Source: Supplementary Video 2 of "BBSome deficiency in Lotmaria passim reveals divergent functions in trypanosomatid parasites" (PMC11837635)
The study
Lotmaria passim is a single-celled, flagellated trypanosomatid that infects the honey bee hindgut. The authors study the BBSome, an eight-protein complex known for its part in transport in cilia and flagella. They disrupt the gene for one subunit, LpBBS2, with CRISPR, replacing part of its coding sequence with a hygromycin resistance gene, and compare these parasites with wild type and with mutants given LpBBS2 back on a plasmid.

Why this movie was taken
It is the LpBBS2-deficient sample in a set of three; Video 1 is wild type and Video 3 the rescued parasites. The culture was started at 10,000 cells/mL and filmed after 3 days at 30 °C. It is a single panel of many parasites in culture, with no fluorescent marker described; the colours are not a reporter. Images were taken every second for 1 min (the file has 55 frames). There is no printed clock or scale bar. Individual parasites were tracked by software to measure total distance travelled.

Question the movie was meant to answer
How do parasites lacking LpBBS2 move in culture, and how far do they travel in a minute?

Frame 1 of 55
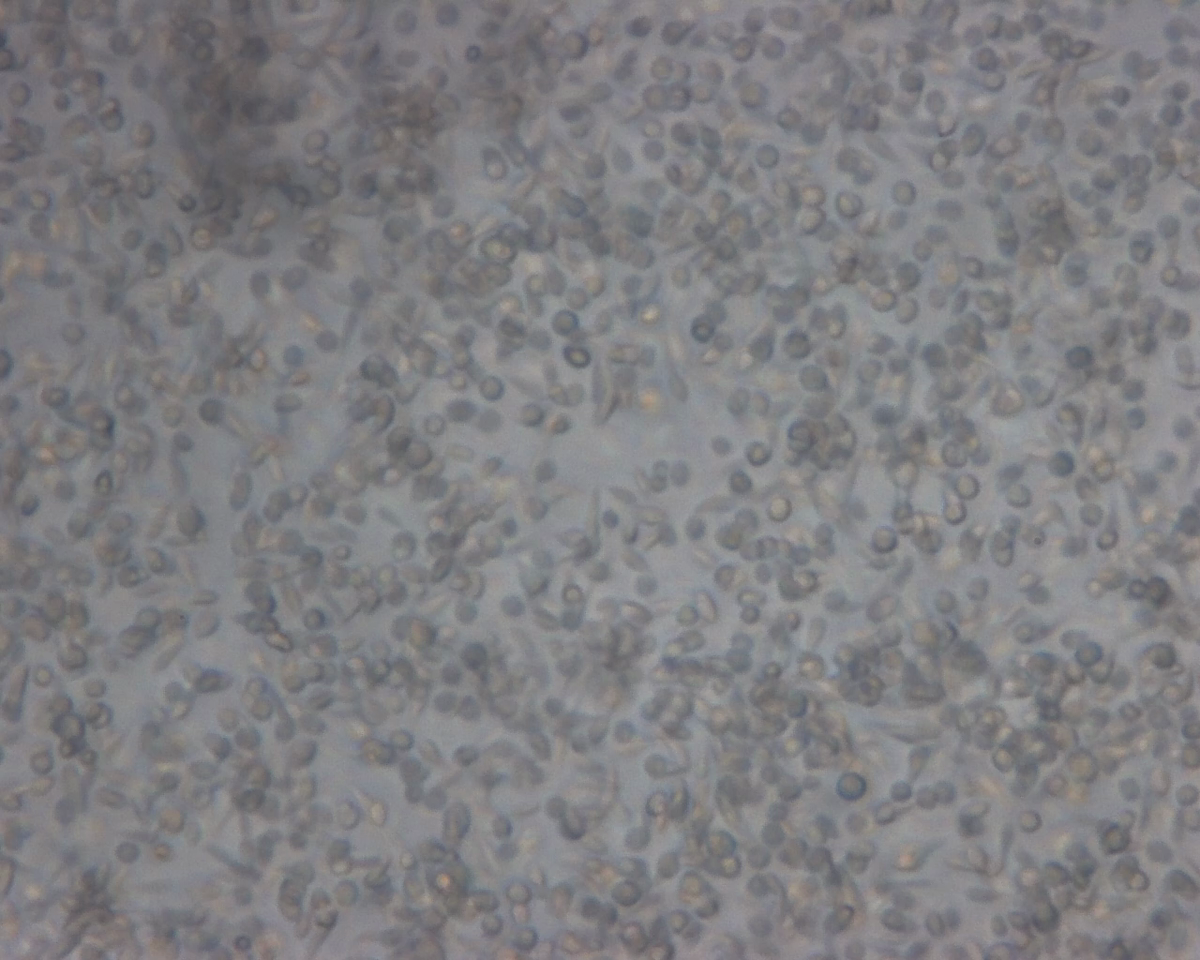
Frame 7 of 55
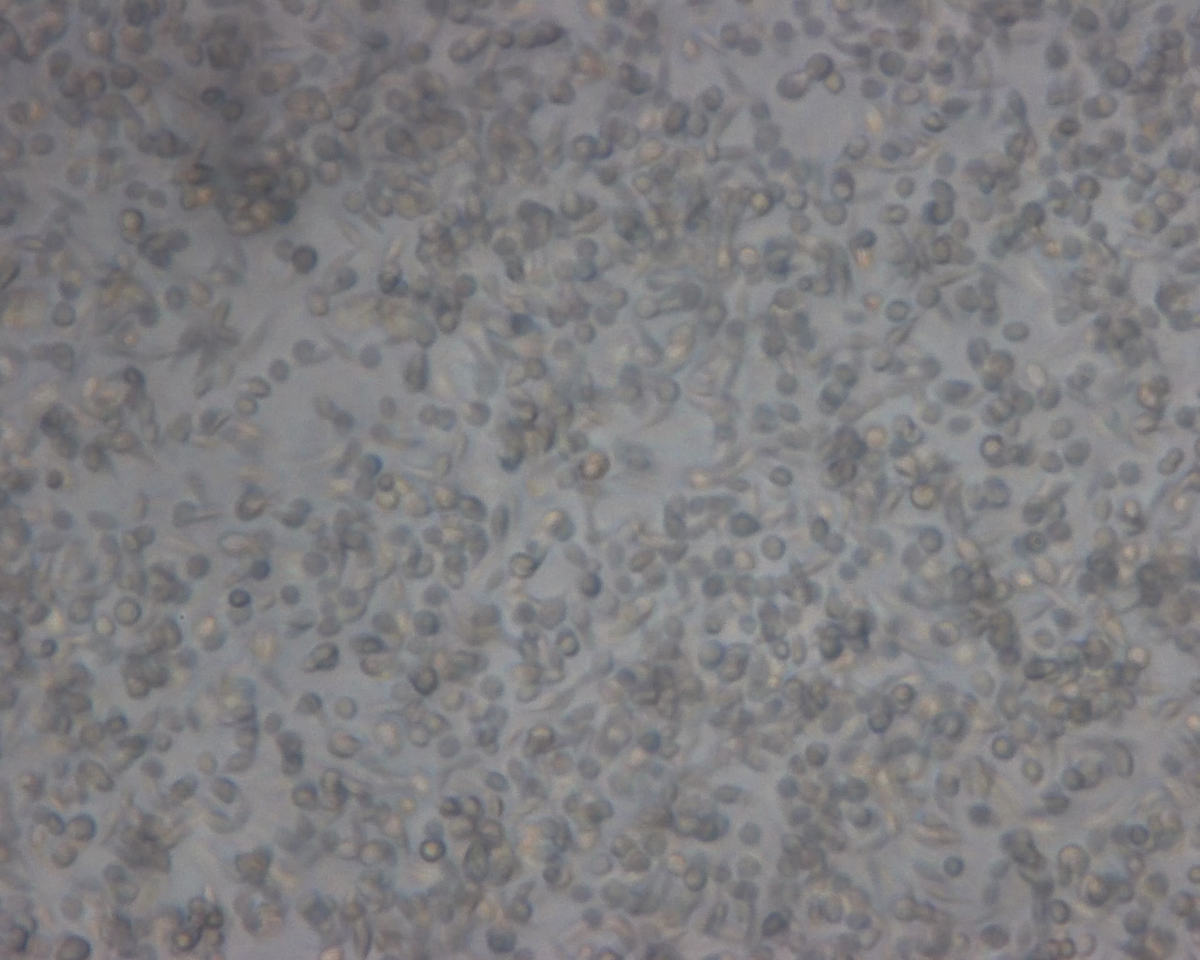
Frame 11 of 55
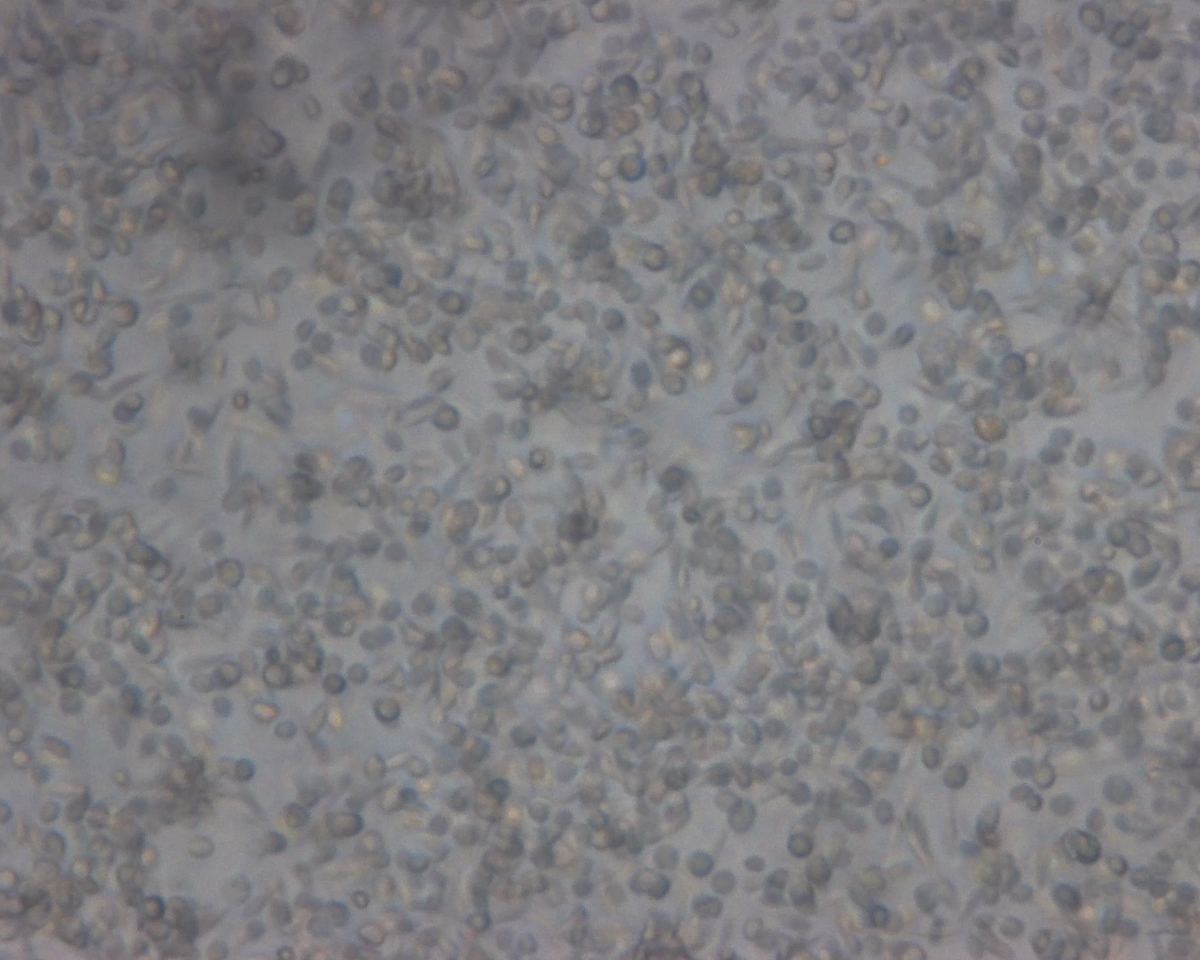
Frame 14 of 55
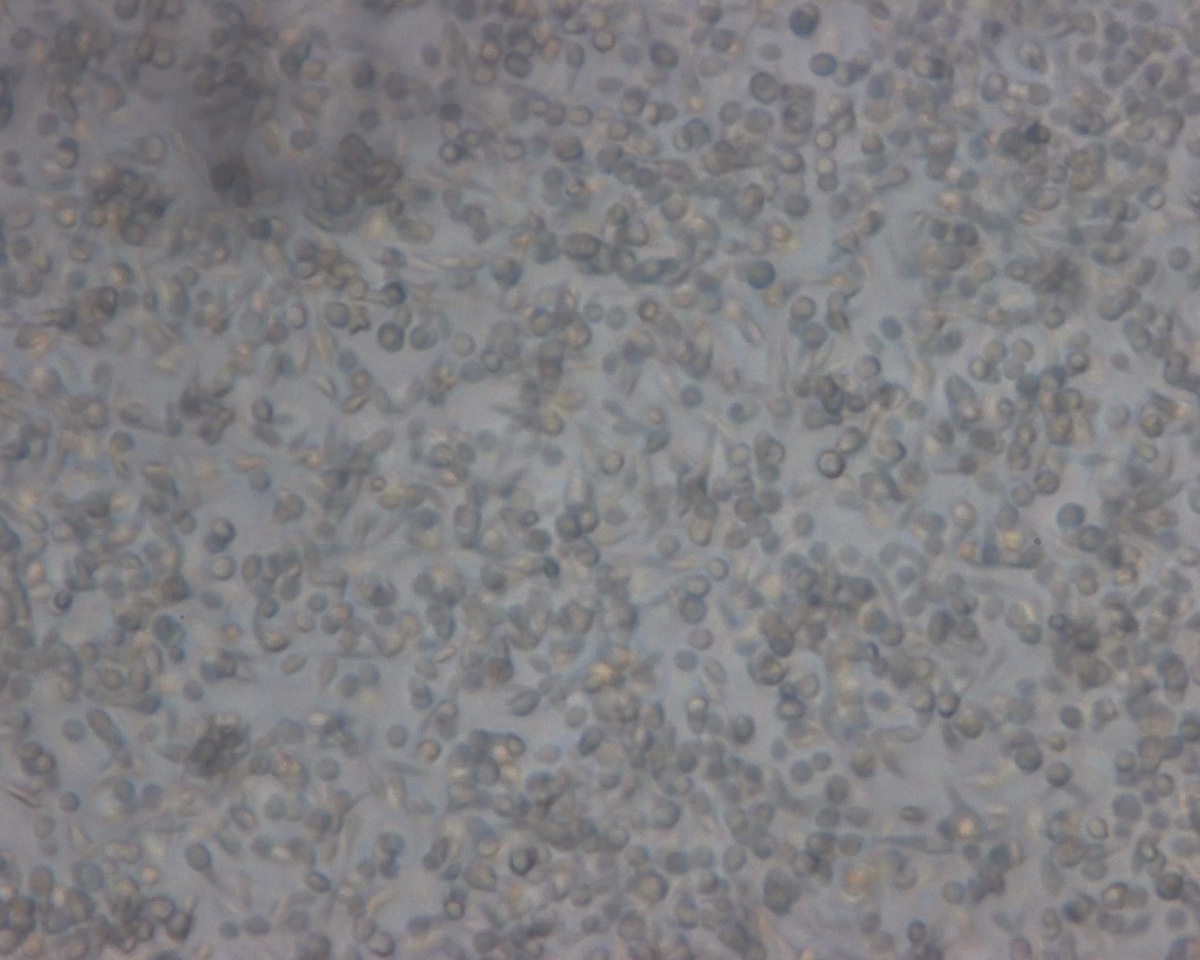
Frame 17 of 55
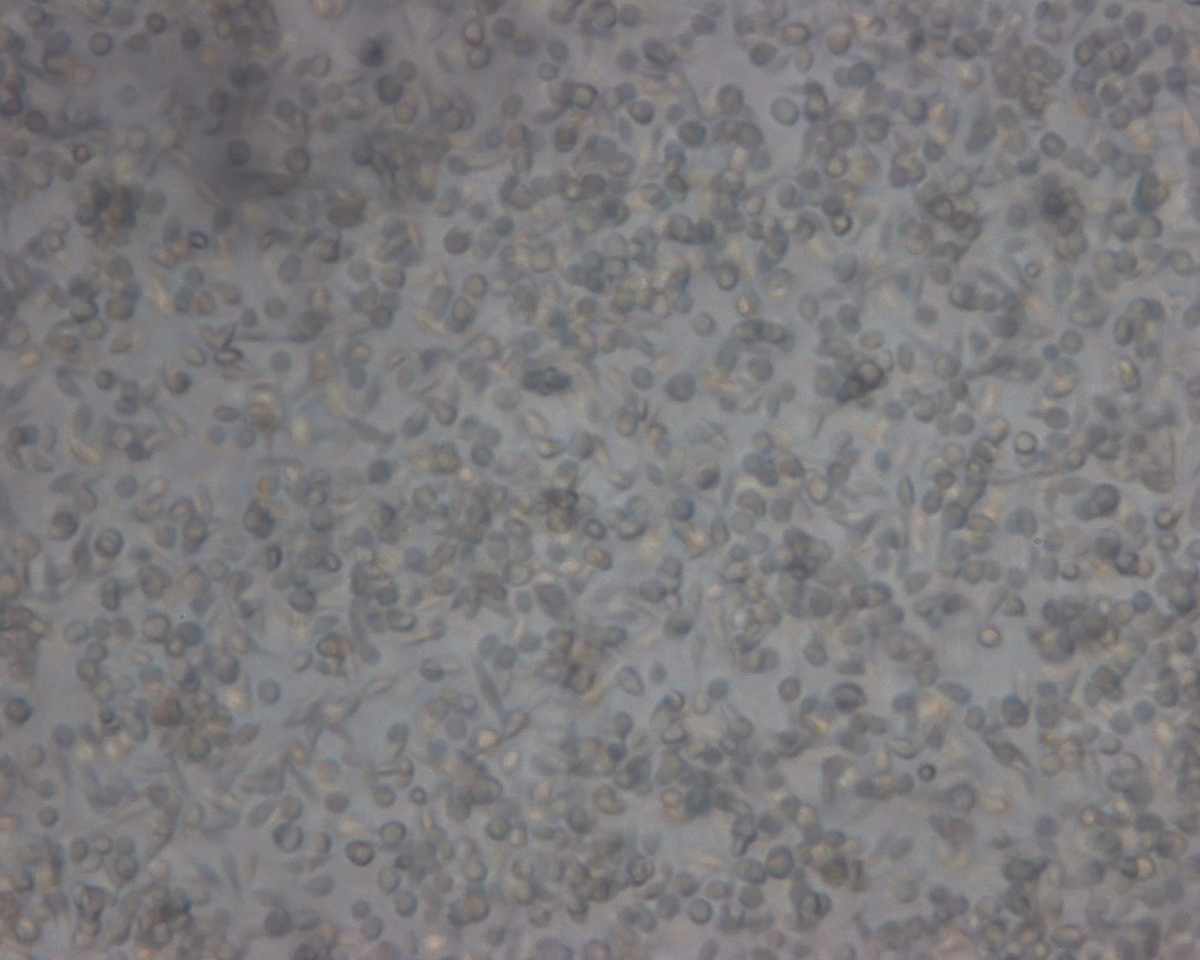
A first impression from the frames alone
About half of the LpBBS2-deficient parasites look round, alongside slender cells in the same culture. Seen: round or nearly round outlines are mixed with spindle-shaped cells from the first frame to the last. My notes put round outlines at about half here and about one in seven in the wild-type and rescued movies. The background describes a flagellar transport subunit and predicts no change in body shape. Established: trypanosomatid body form is linked to the flagellum and its attachment region. Inference: losing LpBBS2 shortens or rounds the body, or shifts cells toward a rounded growth stage. Two classes in one mutant culture would suggest incomplete penetrance, a cell-cycle or culture-age effect, or a developmental switch.

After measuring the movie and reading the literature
Bee parasites lacking LpBBS2 often look round
In the one movie of bee-gut parasites lacking the transport gene LpBBS2, about 43% of 7,510 measured outlines are round, against 8-9% in one normal and one gene-restored movie; the paper reports shorter cells but not rounding, and the cause is untested.

What could not be tested comes first. There is one mutant movie, no side-on width measurement, no viability stain, and at one frame per second single cells could not be followed. The movies therefore show outlines, not causes.

What is seen is clear. Wild-type Lotmaria passim are mostly slender swimmers, as are the rescued parasites. In the LpBBS2-deficient movie many free cells are round or plump. By one rule, 43% of 7,510 outlines are round, against 9% of 5,194 in wild type and 8% of 5,890 in rescue; slender outlines fall from about 66% to 10%. The contrast survives changes of threshold, colour and blur, a texture measure that needs no segmentation, and matching for crowding. In 19 of 19 sampled frames the mutant lies above every control frame.

The absolute figure is soft. Cells pasted into the crowded images were rarely recovered, and slender ones in the mutant movie kept a slender reading only about half the time. The round fraction also varies with outline size, and the rescue movie is optically softer.

The first reader's two classes are not visible: the outlines form one broad hump, and normal-shaped cells could be at most about 11-16% of those detected. This is not decisive, because projection can hide classes.

End-on tadpoles remain the main rival. Round outlines have the same diameter in every strain, and some linked slender outlines read round a frame or two later. Yet randomly oriented cells of aspect 2.5-3 should give only 5-8% round outlines; an aspect of 1.5 gives 38% but cannot produce the slender tail, so a spread of plumper shapes fits best. One stressed dish is also possible, although the strains' growth curves match.

The paper reports smaller bodies and shorter flagella and plots length, but not rounding, and pictures a spindle-shaped mutant. The nearest published case is the sterol C-5 desaturase mutant of the same parasite, smaller and rounded at 20 °C. Leishmania IFT140 mutants are short, and T. brucei with ARL6 and BBS1 both disturbed shows rounded cells; L. major without BBS1 keeps its shape.

I keep a narrow claim: round outlines are about five times as frequent in this one mutant movie, probably an under-described part of the published small-body phenotype. Measuring width and length of unselected fixed cells from both clones, with a viability stain, would decide most of the rest.

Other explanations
1. Orientation (about 15%): ordinary tadpoles seen end-on more often. For: round outlines have the same median diameter in all strains (18.6, 18.3, 17.8 px); less motile cells may sit differently. In the mutant, 29% of linked slender outlines read round one frame later and 50% two frames later, as tumbling, mislinking or noise would give (few links). Against: random orientation at the published kind of shape gives under 20% round; crowding has no effect. Tracking cannot settle it: only 4.4% of mutant outlines link; 63% of linked round ones stay round against 40% at a 15-frame chance lag.
2. Stress, age or dying cells in this one dish (about 15%): early stationary phase, one sample, no viability stain. Against: matched growth curves, low rescue fraction. Not excluded.
3. Imaging or segmentation (about 5%): paste-in calibration was poor and rescue optics differ. Against: blur test, coherence, sharp circles by eye.
4. Two classes - incomplete penetrance, or a switch to oval haptomonads (about 3%). Pooled outlines show one broad peak, and normal-shaped cells could be at most about 11-16% of detected outlines; both are soft, because projection can hide two classes and slender cells are under-detected. Absent LpBBS2 mRNA argues against escapees. Haptomonads are oval, adherent and short-flagellated; flagella cannot be scored here, so this form is not excluded for some cells.

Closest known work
Nearest: PMC13142150 (opened, passages): L. passim lacking sterol C-5 desaturase has 'smaller, rounded cell bodies', rescued by the gene, with cold-sensitive growth. Same: organism, smaller and rounded bodies, cold sensitivity. Differs: another gene, and rounding reported at 20 °C.
- PMC11837635 (source, opened): same mutant, shorter bodies and flagella; no rounding.
- PMC10939215 (opened, passages): L. passim without both flagellar calcium-binding proteins has shorter bodies and flagella; no rounding in the passages read.
- PMC6282073 (opened, passages): Leishmania without IFT140 is shorter with no external flagellum; link of body and flagellum elongation proposed.
- PMC3793860 (opened, passages): T. brucei with ARL6 knockdown plus BBS1 overexpression, 'rounded cells (data not shown)'; a combined disturbance with growth loss.
- PMC3916885 (opened, passages): Leishmania major without BBS1 keeps gross morphology and body length; opposite result for a sister subunit.
- PMC10957890 (opened, passages): wild-type L. passim forms oval attached haptomonads.
Left as new: only the frequency of round outlines in one LpBBS2-deficient culture grown at 30 °C.

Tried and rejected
- First robustness and tracking script printed nothing; rewritten.
- Tracking round cells to see whether they turn slender: linkage 0.9-1.3% in controls (0.3-0.9% by chance) and 4.4% in the mutant; inconclusive.
- Paste-in calibration: failed, 4-33% recovered.
- Size as evidence against end-on views: failed, diameters match across strains.
- Two-class reading: no second peak in pooled outlines, not a decisive test.
- Single-aspect model: fails on the slender tail.
- Searches for rounding in BBSome mutants: none found for BBS2 in a flagellate; titles and abstracts only.

